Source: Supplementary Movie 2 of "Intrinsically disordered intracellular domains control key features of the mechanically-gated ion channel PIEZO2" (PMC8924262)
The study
The authors delete the intracellular domains of mouse PIEZO2, a mechanically gated channel, one at a time, express the mutants in Neuro2a mouse neuroblastoma cells lacking PIEZO1, and test channel function with electrophysiology, imaging and neurite outgrowth assays.

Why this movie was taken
It is one of a pair, filmed to compare a mutant with the full-length channel (Supplementary Movie 1). This one shows PIEZO2 lacking IDR5, the intracellular linker between transmembrane helices 12 and 13, tagged with the red fluorescent protein mScarlet (shown in grey). Live TIRF imaging shows only fluorescence near the cell-substrate interface; the paper treats the bright spots as channel clusters. Yellow lines are tracks of individual clusters made by TrackMate software and drawn on the images; they are not fluorescence. Single panel, 37 °C, about 10 frames per second; printed clock 0 to 29.988 s. Scale bar 2 µm.

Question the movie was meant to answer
How, if at all, do clusters of the mutant channel move in the plasma membrane over 30 s?

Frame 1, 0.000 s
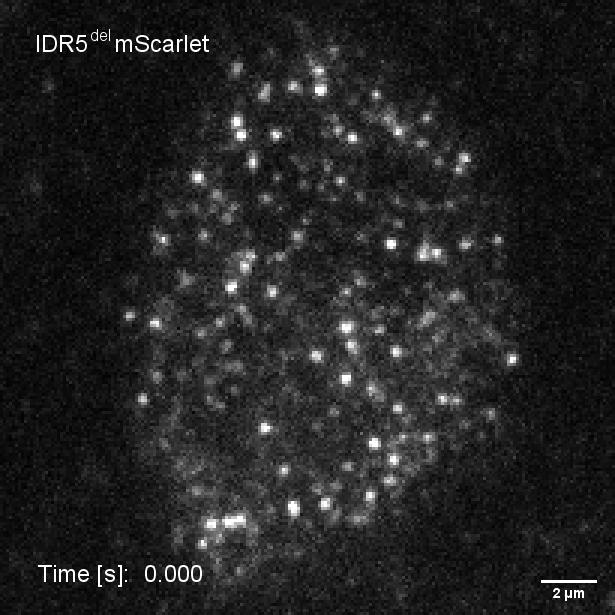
The basal surface of a Neuro2a cell carries PIEZO2 lacking IDR5, and the mutant channel is gathered into many discrete clusters rather than spread evenly. From structural work, PIEZO2 is a trimer whose three long, curved blades surround a central pore and bend the membrane into a dome. Membrane tension is thought to flatten the blades and open the pore, letting in cations, including calcium; in sensory neurons this underlies touch and proprioception. IDR5 lies on the cytoplasmic side of each blade, where it could contact the cytoskeleton or other partners. If it helps to anchor or confine the channel, its loss should change how clusters move; if not, they should behave like the full-length ones.

At time zero, dozens of compact mScarlet spots, many near the optical resolution limit, dot a footprint roughly 14 by 19 µm, both in the interior and along the margin, some in close pairs or short rows. The deletion therefore does not stop the protein from reaching the basal cortex or forming puncta. Brighter spots probably hold more channels, though closeness to the coverslip also raises TIRF signal, and some dim, blurred spots may be vesicles just beneath the membrane. Mobility cannot be judged yet, as no tracks have accumulated.

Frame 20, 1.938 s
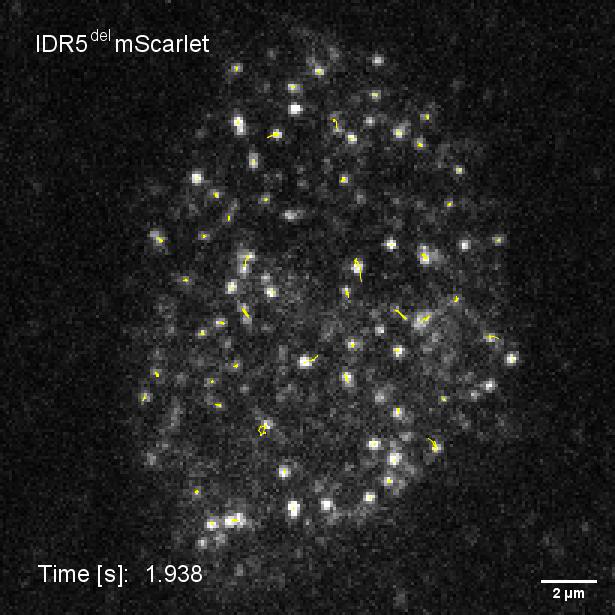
The mutant channel clusters already behave as a mixed population: most are held almost in place, while a minority wander. Bright clusters along the lower margin and several in the interior barely shift over 1.9 s, and many tracks are still dots. By contrast, one central cluster moved about 0.8 µm toward the upper margin, then partly back; others moved about 0.5 µm or traced a small loop. The mixed directions, beside fixed neighbours, argue against cell drift and fit thermal diffusion better than sustained motor transport.

Near the upper margin, a bright untracked cluster appears to have moved roughly 1 µm, so the tracks do not capture all the motion. Some bright spots disappear, including one near the cell centre within 0.3 s, perhaps by rapid movement, dispersal or leaving the TIRF zone.

The still clusters are probably confined by cortical actin, adhesion or endocytic structures, so losing IDR5 does not free every cluster. Whether it loosens them requires the full-length comparison.

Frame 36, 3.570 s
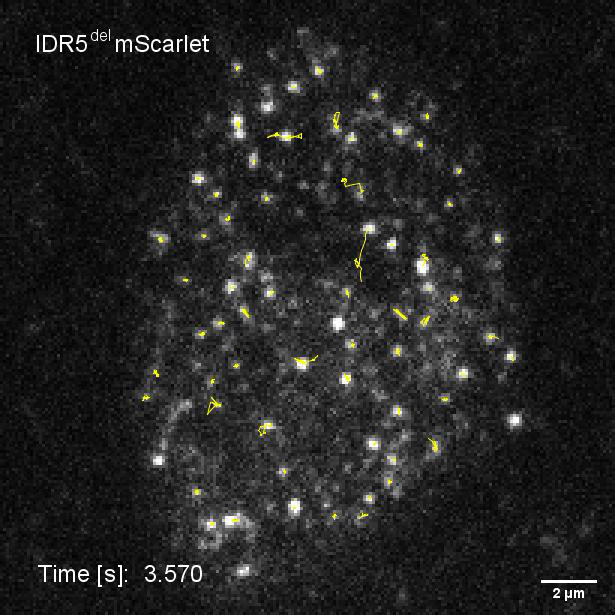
Most IDR5-deleted clusters remain confined, but one has switched from local jiggling to a fast run, and others are coming and going at the basal surface. The central cluster lingered until about 2.75 s, then travelled roughly 1.2 µm toward the upper margin in 0.8 s, about 1.5 µm/s, along a nearly straight path. That speed fits a vesicle hauled along a microtubule, although brief free diffusion could also produce one such run. My earlier preference for diffusion is therefore less secure for this cluster. A cluster nearer the upper margin instead went out and partly back across about 1.2 µm, more like diffusion.

A bright, untracked cluster appeared near the cell centre by 2.24 s and then held almost still. Another at the side margin appeared and vanished within about 0.5 s, and a similar one later lit up nearby. These are probably vesicles entering and leaving the TIRF zone, or fast arrivals; no spreading that would indicate fusion is visible.

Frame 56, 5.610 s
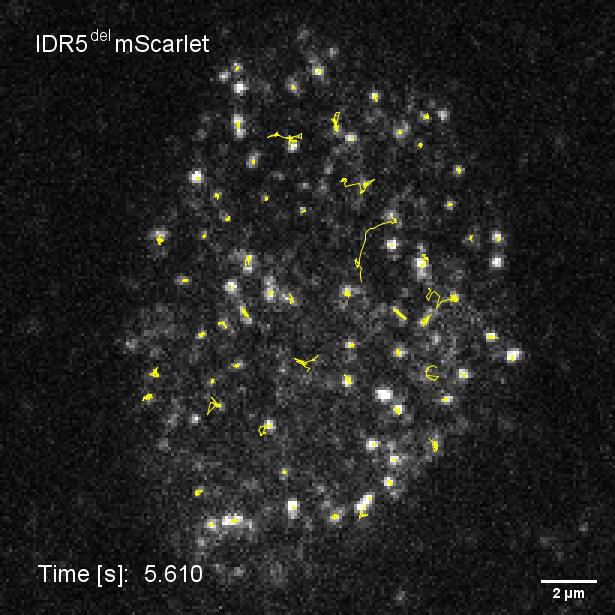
Most IDR5-deleted clusters stay confined, while mobile ones stop, join neighbours or leave the evanescent field. The fast central cluster turned toward the side margin, covered roughly 0.9 µm by about 4.3 s, then settled and later dimmed. A turn and a halt suit either a vesicle on a curved or crossing microtubule or free diffusion followed by trapping.

A second cluster wandered about 1 µm and reached a confined one by 4.6 s; the bright overlap had faded by 5.3 s, so stable merging is not shown. Conversely, a bright cluster brightened beside a confined neighbour, then moved about 0.7 µm away between 4.9 and 5.3 s, leaving it in place: passing or splitting both fit.

The bright central cluster I called almost still moved off about 0.8 µm, abutted a confined neighbour by 4.4 s, then slipped aside, became diffuse and vanished by 4.9 s. It was therefore not captured there; withdrawal of a vesicle would explain the loss, although dispersal in the membrane is possible. Another, near the side margin, appeared by 3.9 s and has stayed put, so newcomers can still be held without IDR5.

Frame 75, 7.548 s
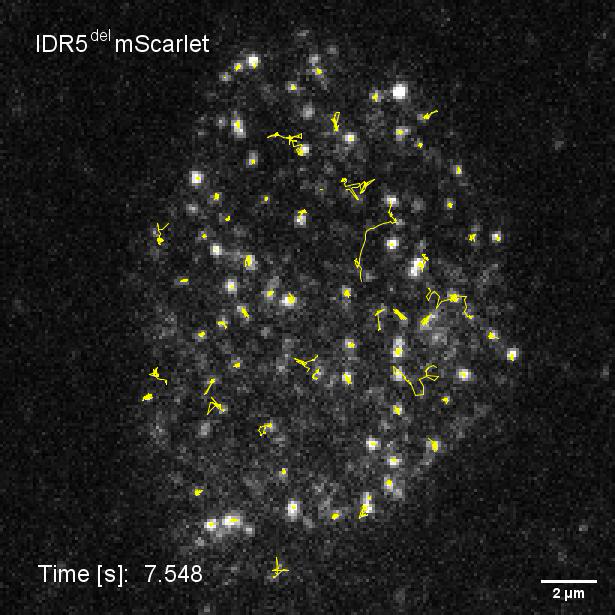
Confinement of IDR5-deleted clusters is proving reversible: most remain held, but some that had stopped move again. The former fast cluster, whose dimming I noted, brightened again and crept about 0.7 µm toward the upper margin over roughly 1.5 s, far slower than its earlier run. That suits loose trapping or crowded diffusion better than continuous motor transport. Near the side margin, where a wanderer had met a confined cluster, a bright cluster left along a bent path of about 0.9 µm between 5.9 and 6.9 s, so the meeting was probably a temporary stop. Another, which had traced a small loop, covered over 1 µm and then paused by 6.9 s.

Exchange with the TIRF zone probably continues. A very bright cluster appeared near the upper margin by 6.9 s and stayed, while an interior one was visible only around 5.9–6.2 s. One at the side margin, possibly the newcomer I called held, vanished by 6.2 s, so such holding may be brief.

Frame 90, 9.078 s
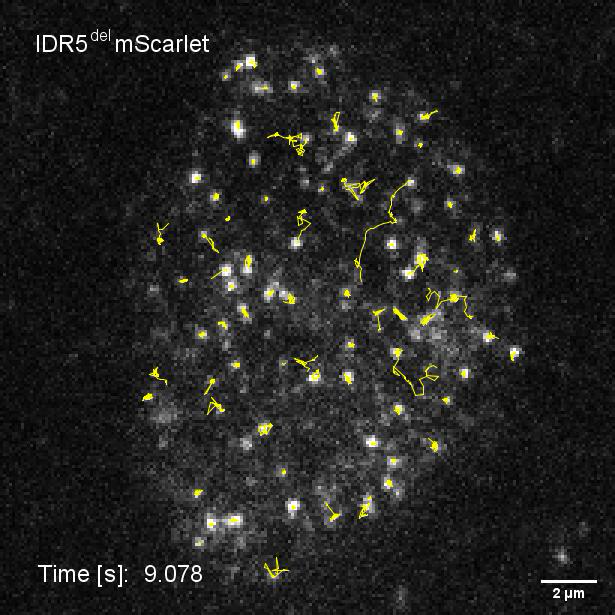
Mobile IDR5-deleted clusters keep alternating between pauses and excursions, while most others remain held. The former fast cluster crept about another 1 µm toward the upper margin in 1.5 s. It has now kept roughly this heading for about 3 s, which makes slow, interrupted vesicle transport more plausible than I allowed, although one diffusive path could look the same. An interior cluster jiggled in place until about 8.1 s, then moved roughly 0.9 µm by 9.1 s, probably escaping a weak trap.

The wanderer that had paused by 6.9 s met a confined neighbour near 8.1 s. One spot remains, no brighter than before, so coalescence is unproven and loss of one partner is possible. Conversely, an elongated bright spot resolved into two clusters about 0.7 µm apart, by separation or passing.

The very bright cluster I said had stayed near the upper margin vanished by 8.1 s. Another in the lower interior brightened and then faded within about 1.5 s, perhaps a vesicle approaching and withdrawing.

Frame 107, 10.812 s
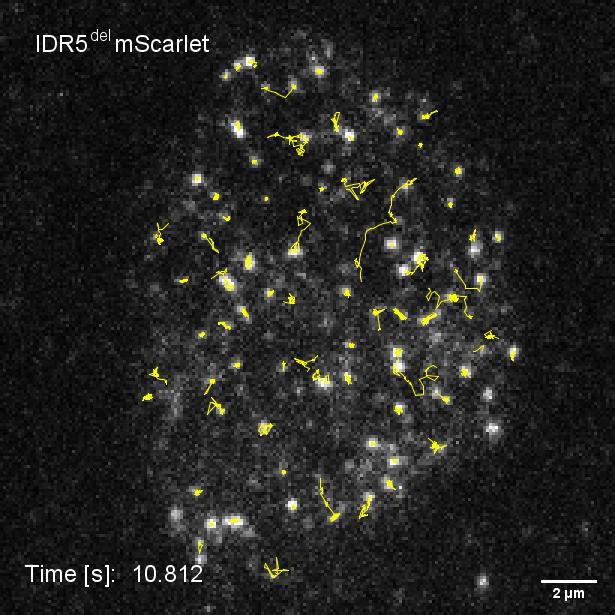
Confinement still dominates, but contact between IDR5-deleted clusters looks temporary, and delivery or approach is most obvious at the margins. In one interior pair the two clusters overlapped into a single very bright spot around 9.7–10.0 s, then became an elongated shape by 10.8 s, which fits close passage without lasting fusion. At the upper margin, a cluster travelled about 1 µm to a confined neighbour by 10.0 s. One spot remains, no brighter, so merging is again unproven. Near the side margin, another cluster covered roughly 1 µm within about 0.6 s, then was held.

The former fast cluster advanced only about 0.2 µm further and is now dim, which weakens the case for sustained transport.

A very bright, untracked cluster lit up at the lower side margin by 10.2 s and dimmed by 10.8 s, while another higher along the margin was seen only around 10.5 s. Neither left a visible spreading halo, so vesicles approaching and withdrawing, or fast lateral movement, are likelier than demonstrable exocytosis.

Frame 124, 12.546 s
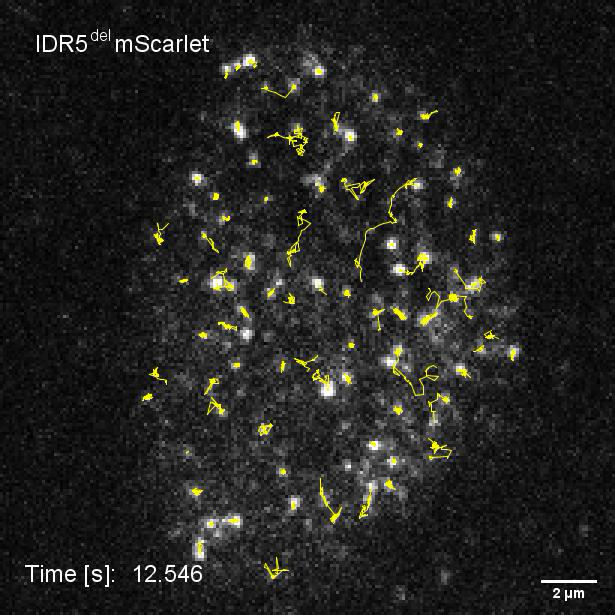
Most IDR5-deleted clusters remain held, while mobile ones shift in short steps with pauses between them. In the lower interior, one cluster moved about 0.5 µm by 11.4 s, paused until about 12 s, then went a similar distance further by 12.5 s, as expected if it slipped between weak traps. A nearby confined cluster made an excursion of about 0.6 µm and doubled back by 11.6 s, which fits diffusion better than directed hauling.

Two adjoining clusters in the interior overlapped brightly around 11.1–11.6 s and are distinguishable again by 12.5 s. This again favours transient contact, perhaps within a shared confinement zone, over fusion.

In the lower centre, a cluster dimmed at 11.1 s, then grew very bright by 11.4 s and stayed so, by moving closer to the coverslip or gaining a partner. Another appeared near the cell centre by 11.9 s and crept about 0.4 µm, probably a vesicle approaching or a rapid lateral arrival. The bright newcomer at the lower side margin has vanished, so its stay was brief.

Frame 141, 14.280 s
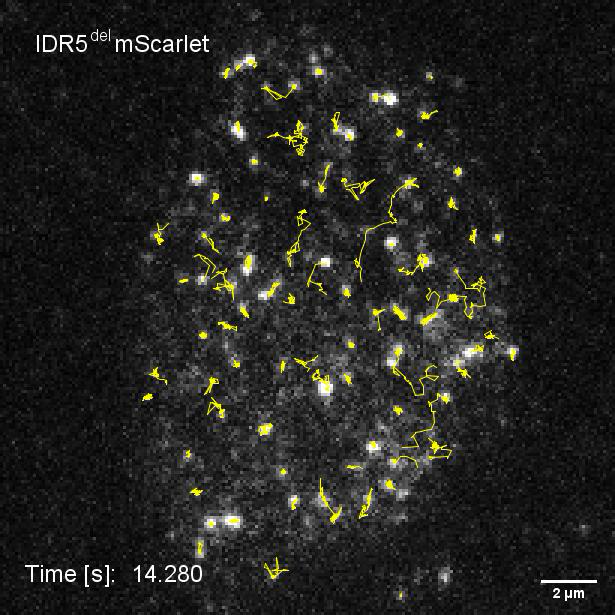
IDR5-deleted clusters are still mostly held, but several left a pause in abrupt steps. The newcomer near the cell centre stayed almost still until about 13.2 s and shifted slightly. It then moved about 0.8 µm toward the upper margin between 13.7 and 14.0 s, and then slowed. Its bent path and stop-and-go pace fit release from a weak trap, although a brief motor-driven run could look similar. The lower-interior cluster that had been stepping between pauses continued inward in two bursts, about 0.8 µm by 13.0 s and about 0.9 µm between 13.4 and 13.8 s, with a pause of some 0.4 s between them, then faded by 14.3 s. The turns and the repeated pauses favour diffusion between weak traps; the fading probably means withdrawal or dispersal. A bright cluster near the opposite margin also left its confined neighbour, going over 1 µm.

At the upper margin, a very bright cluster appeared within 0.3 s beside a fixed one, so rapid arrival and approach from below are both possible. The adjoining interior pair blurred together, then resolved again, supporting contact without lasting fusion.

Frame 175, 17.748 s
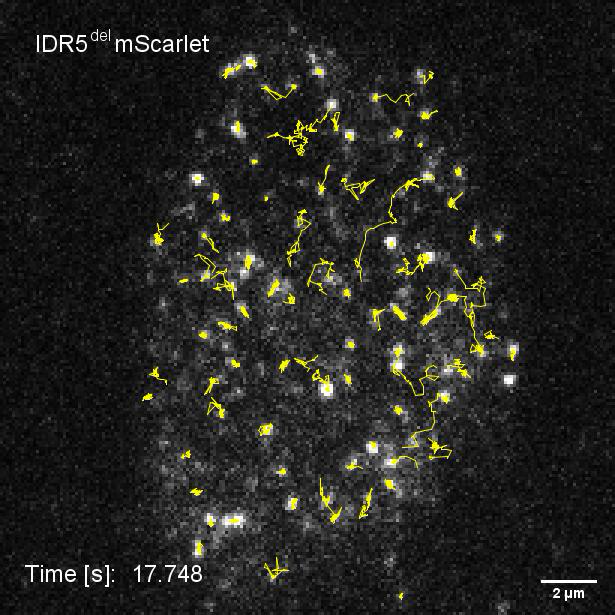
Most IDR5-deleted clusters are still held, but confinement that lasted many seconds can end. The cluster near the upper margin that had jiggled in a small patch left it, advancing slowly at first and then about 0.7 µm in the final 0.6 s, probably by escaping a weak trap. The former fast cluster was nearly still until about 16.6 s, then stepped roughly 0.6 µm toward the side margin by 17.1 s and stopped again, which also suits intermittent trapping.

The newcomer near the cell centre waited until about 16.6 s, then dimmed and moved partly back, so its track now nearly closes a loop. That favours diffusion over the motor-driven run I had left open.

At the upper margin, the very bright arrival moved about 0.7 µm away from its fixed neighbour by 14.9 s and was gone by 15.4 s. Another bright cluster appeared at the side margin after 17.1 s, by vesicle approach or rapid lateral arrival.

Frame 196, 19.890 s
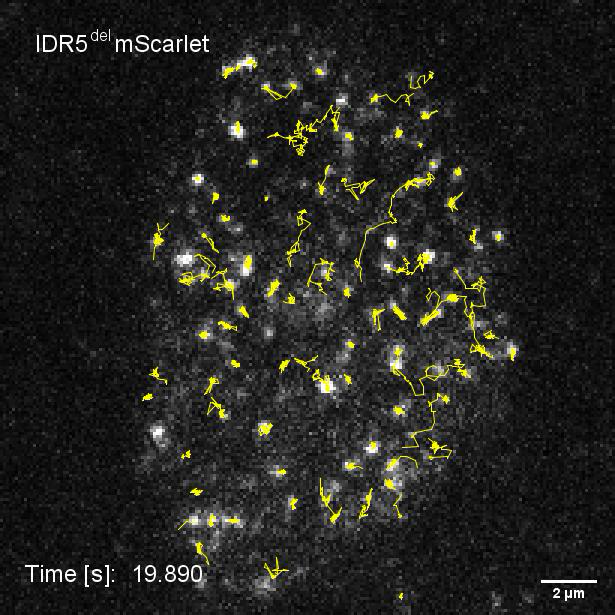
IDR5-deleted clusters remain mostly held, but exchange at the cell margins continues and captured clusters still slip locally. The bright cluster that arrived at the side margin stayed until about 18.2 s, then slid roughly 1 µm along the edge by 18.8 s, dimmed and was gone by 19.2 s. That order suits release from a weak trap followed by vesicle withdrawal or dispersal. On the opposite margin, another cluster emerged faintly around 18.5 s, brightened by 19.2 s, crept inward about 0.4 µm and was held. An interior one was visible only from about 18.8 to 19.6 s, probably a brief vesicle approach.

Both clusters I described as having left their traps moved little: the former fast one stayed within its last patch, and the one near the upper margin was recaptured after its step. Elsewhere, a previously confined cluster near the opposite margin made a looping excursion of about 0.7 µm, which favours diffusion over directed hauling.

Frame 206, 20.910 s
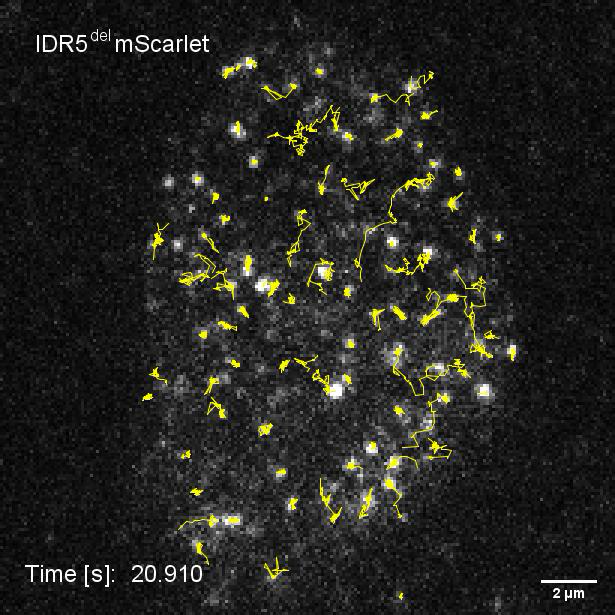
Turnover near the margins dominates this second, while most IDR5-deleted clusters remain held. The newcomer I described as held on the lower side margin was not kept: it drifted about 0.3 µm along the edge until 20.3 s, shifted roughly 0.6 µm inward between 20.3 and 20.7 s while dimming, and was gone by 20.8 s. That order suits release from a weak trap followed by withdrawal or dispersal. On the opposite side, a newcomer was faint around 20.6 s and bright by 20.9 s. Neither left a visible spreading halo, so vesicles withdrawing and approaching remain likely, though dispersal or fast lateral movement could look similar.

In the interior, a bright cluster emerged by 20.6 s between two confined ones and then stayed almost still; the dimming of one neighbour leaves open whether it slid out from there or rose from below. The very bright lower-central cluster crept only about 0.3 µm, as expected for a shifting weak trap. Along the lower margin, a cluster reached its neighbour about 0.6 µm away, but the remaining spot is no brighter, so merging is again unproven.

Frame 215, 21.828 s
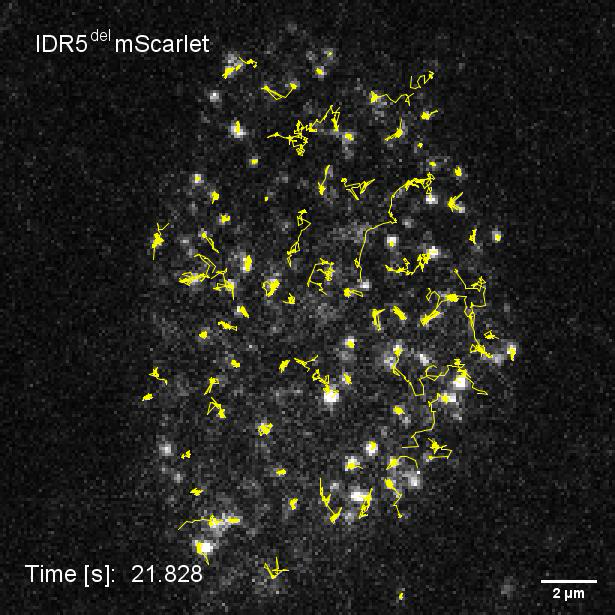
Release from confinement is more visible in this second, although most IDR5-deleted clusters remain held. The bright newcomer at the side margin was not captured: it crept inward about 0.9 µm over 0.9 s, mostly without reversals, toward a confined neighbour. This could be slow vesicle transport, but so short a path also fits diffusion. An interior cluster held for many seconds slipped about 0.6 µm sideways, and the former fast cluster stepped a similar distance back from the upper margin, both as expected if weak traps let go.

The bright interior cluster I described as nearly still left its site by about 21.4 s while the neighbour beside it brightened, so it may have moved into contact, though withdrawal is also possible. At the margins, one cluster flared only around 21.4–21.5 s, another appeared by 21.4 s and stayed, and a confined one near the lower margin brightened sharply by 21.5 s, probably through vesicle approach or lateral arrival.

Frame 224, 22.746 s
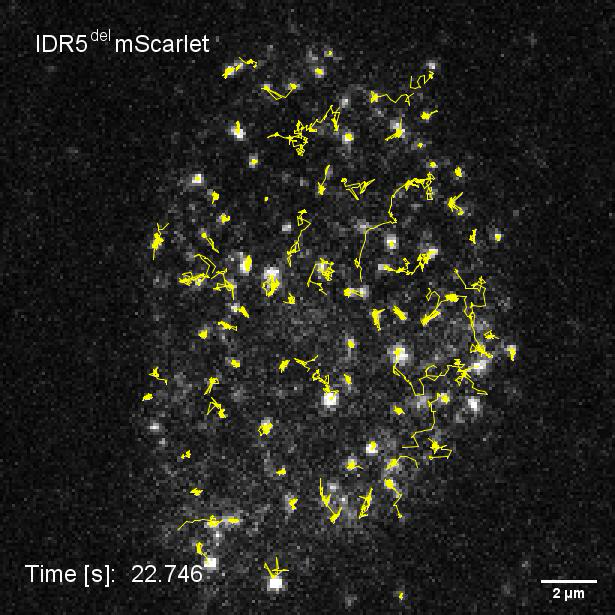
The most obvious change is renewed exchange of IDR5-deleted clusters at the margins, while most others remain held. Near the side margin, a very bright cluster was lost by 22.0 s, another flared nearby only around 22.0–22.2 s, and a third appeared by 22.4 s and stayed. On the lower margin, a cluster rose from faint to very bright by 22.4 s and barely moved. Of two bright ones close to the lower edge, one was lost by about 22.0 s, while the other flickered, dimmed near 22.4 s and crept about 0.6 µm outward, so its dimming was not a departure. Vesicles moving in and out of the TIRF zone would explain the exchange best, though fast lateral arrival and dispersal remain possible.

In the interior, a cluster closed about 0.8 µm on a confined pair by 22.2 s. The group was still lobed at 22.6 s, but is now one bright, compact spot, consistent with close crowding or coalescence; earlier overlaps came apart, so lasting fusion is unproven.

The former fast cluster faded after about 22.2 s without an obvious departure, probably by withdrawal or dispersal.

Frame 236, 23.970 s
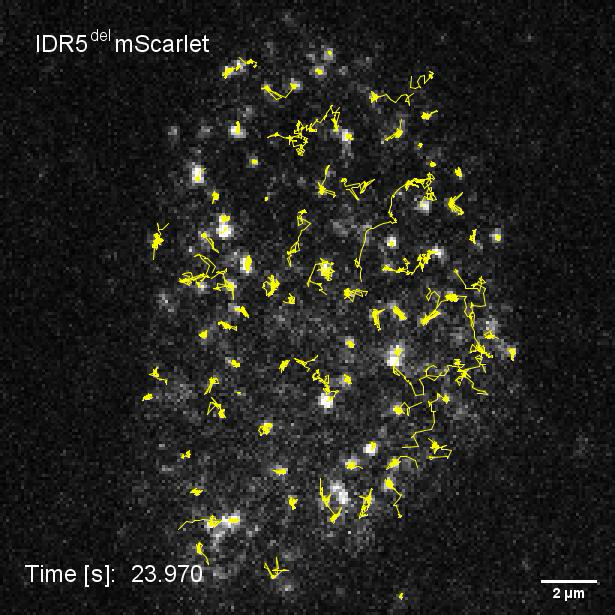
Contact between IDR5-deleted clusters again proves temporary, while most clusters remain held. The compact interior group I described last time lengthened within 0.2 s and soon showed two distinct parts. It is still elongated, which favours crowding in a shared confinement zone over lasting fusion.

Exchange is again fastest near the margins. Toward the lower side, a cluster flared around 23.0–23.2 s and dimmed within about 0.4 s, while a bright one nearer the edge was lost by 23.6 s. The very bright cluster on the lower margin stayed until about 23.4 s, then dimmed and disappeared. Conversely, a bright one joined a confined cluster near the opposite side by 23.6 s and stayed. Vesicles approaching and withdrawing, or lateral movement and dispersal, could produce these changes.

A bright cluster now lies about 0.3 µm from where the former fast one faded. If it is the same cluster, that fading was a reversible withdrawal rather than dispersal, but a newcomer is equally possible.

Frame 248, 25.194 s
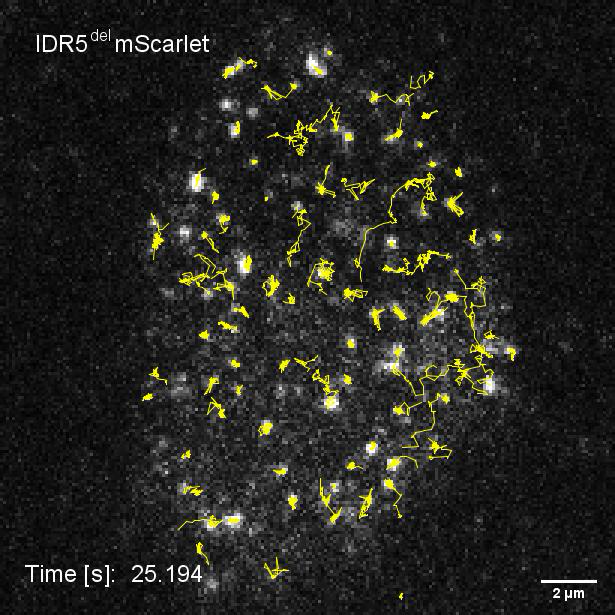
Arrival near the margins and short-range movement dominate this interval, while most IDR5-deleted clusters remain held. Toward the upper side margin, an untracked cluster brightened, apparently moved about 1 µm within 0.6 s, then dimmed and stayed put. This stop after rapid motion fits diffusion into a weak trap, although a vesicle rising toward the coverslip on the way could explain the flare. Very bright clusters also appeared by 24.8 s beside confined neighbours at the upper margin and at the opposite side margin, and both persist, so newcomers can still be retained.

Conversely, a bright cluster in the upper interior was lost by 24.6 s while its confined neighbour remained, by withdrawal, dispersal or fast escape. The elongated interior group again showed two lobes, then dimmed, further weakening the case for fusion.

The software has extended the former fast cluster's track onto the spot that reappeared nearby. This favours reversible withdrawal over dispersal, but a newcomer could have been linked by mistake.

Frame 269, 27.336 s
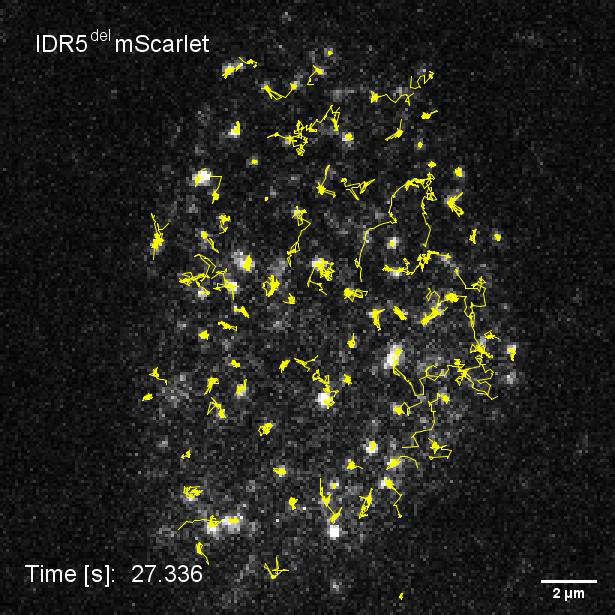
Retention of IDR5-deleted clusters at the margins proves short-lived, while most interior ones remain held. Both very bright newcomers I called retained are lost: the one at the upper margin dimmed over about a second and is now gone, while the one at the side margin shifted outward about 0.4 µm by 25.5 s and vanished by 25.9 s. Another appeared near that side by 26.1 s and was lost after 26.9 s. Just beyond the lower margin, a cluster flared at 26.1–26.2 s, and two very bright ones lit up side by side at 26.4–26.5 s and largely faded within about 0.2 s. Vesicles entering and leaving the TIRF zone, perhaps under a thin cell edge, would explain this, as would fast lateral movement and dispersal.

Near the lower margin, a bright cluster emerged by 25.5 s and seemed to shuttle about 0.5 µm outward, back and, after dimming near 27.1 s, outward again beside a confined neighbour. If it is one cluster, this favours diffusion around a weak trap over directed hauling. The interior group stays elongated and bright, again crowding without proven fusion.

The former fast cluster's track now runs about 1.5 µm to a site that a confined neighbour had already left. A faint spot accompanies only its first few tenths of a micrometre, until about 25.6 s, so escape is uncertain and mislinking possible.

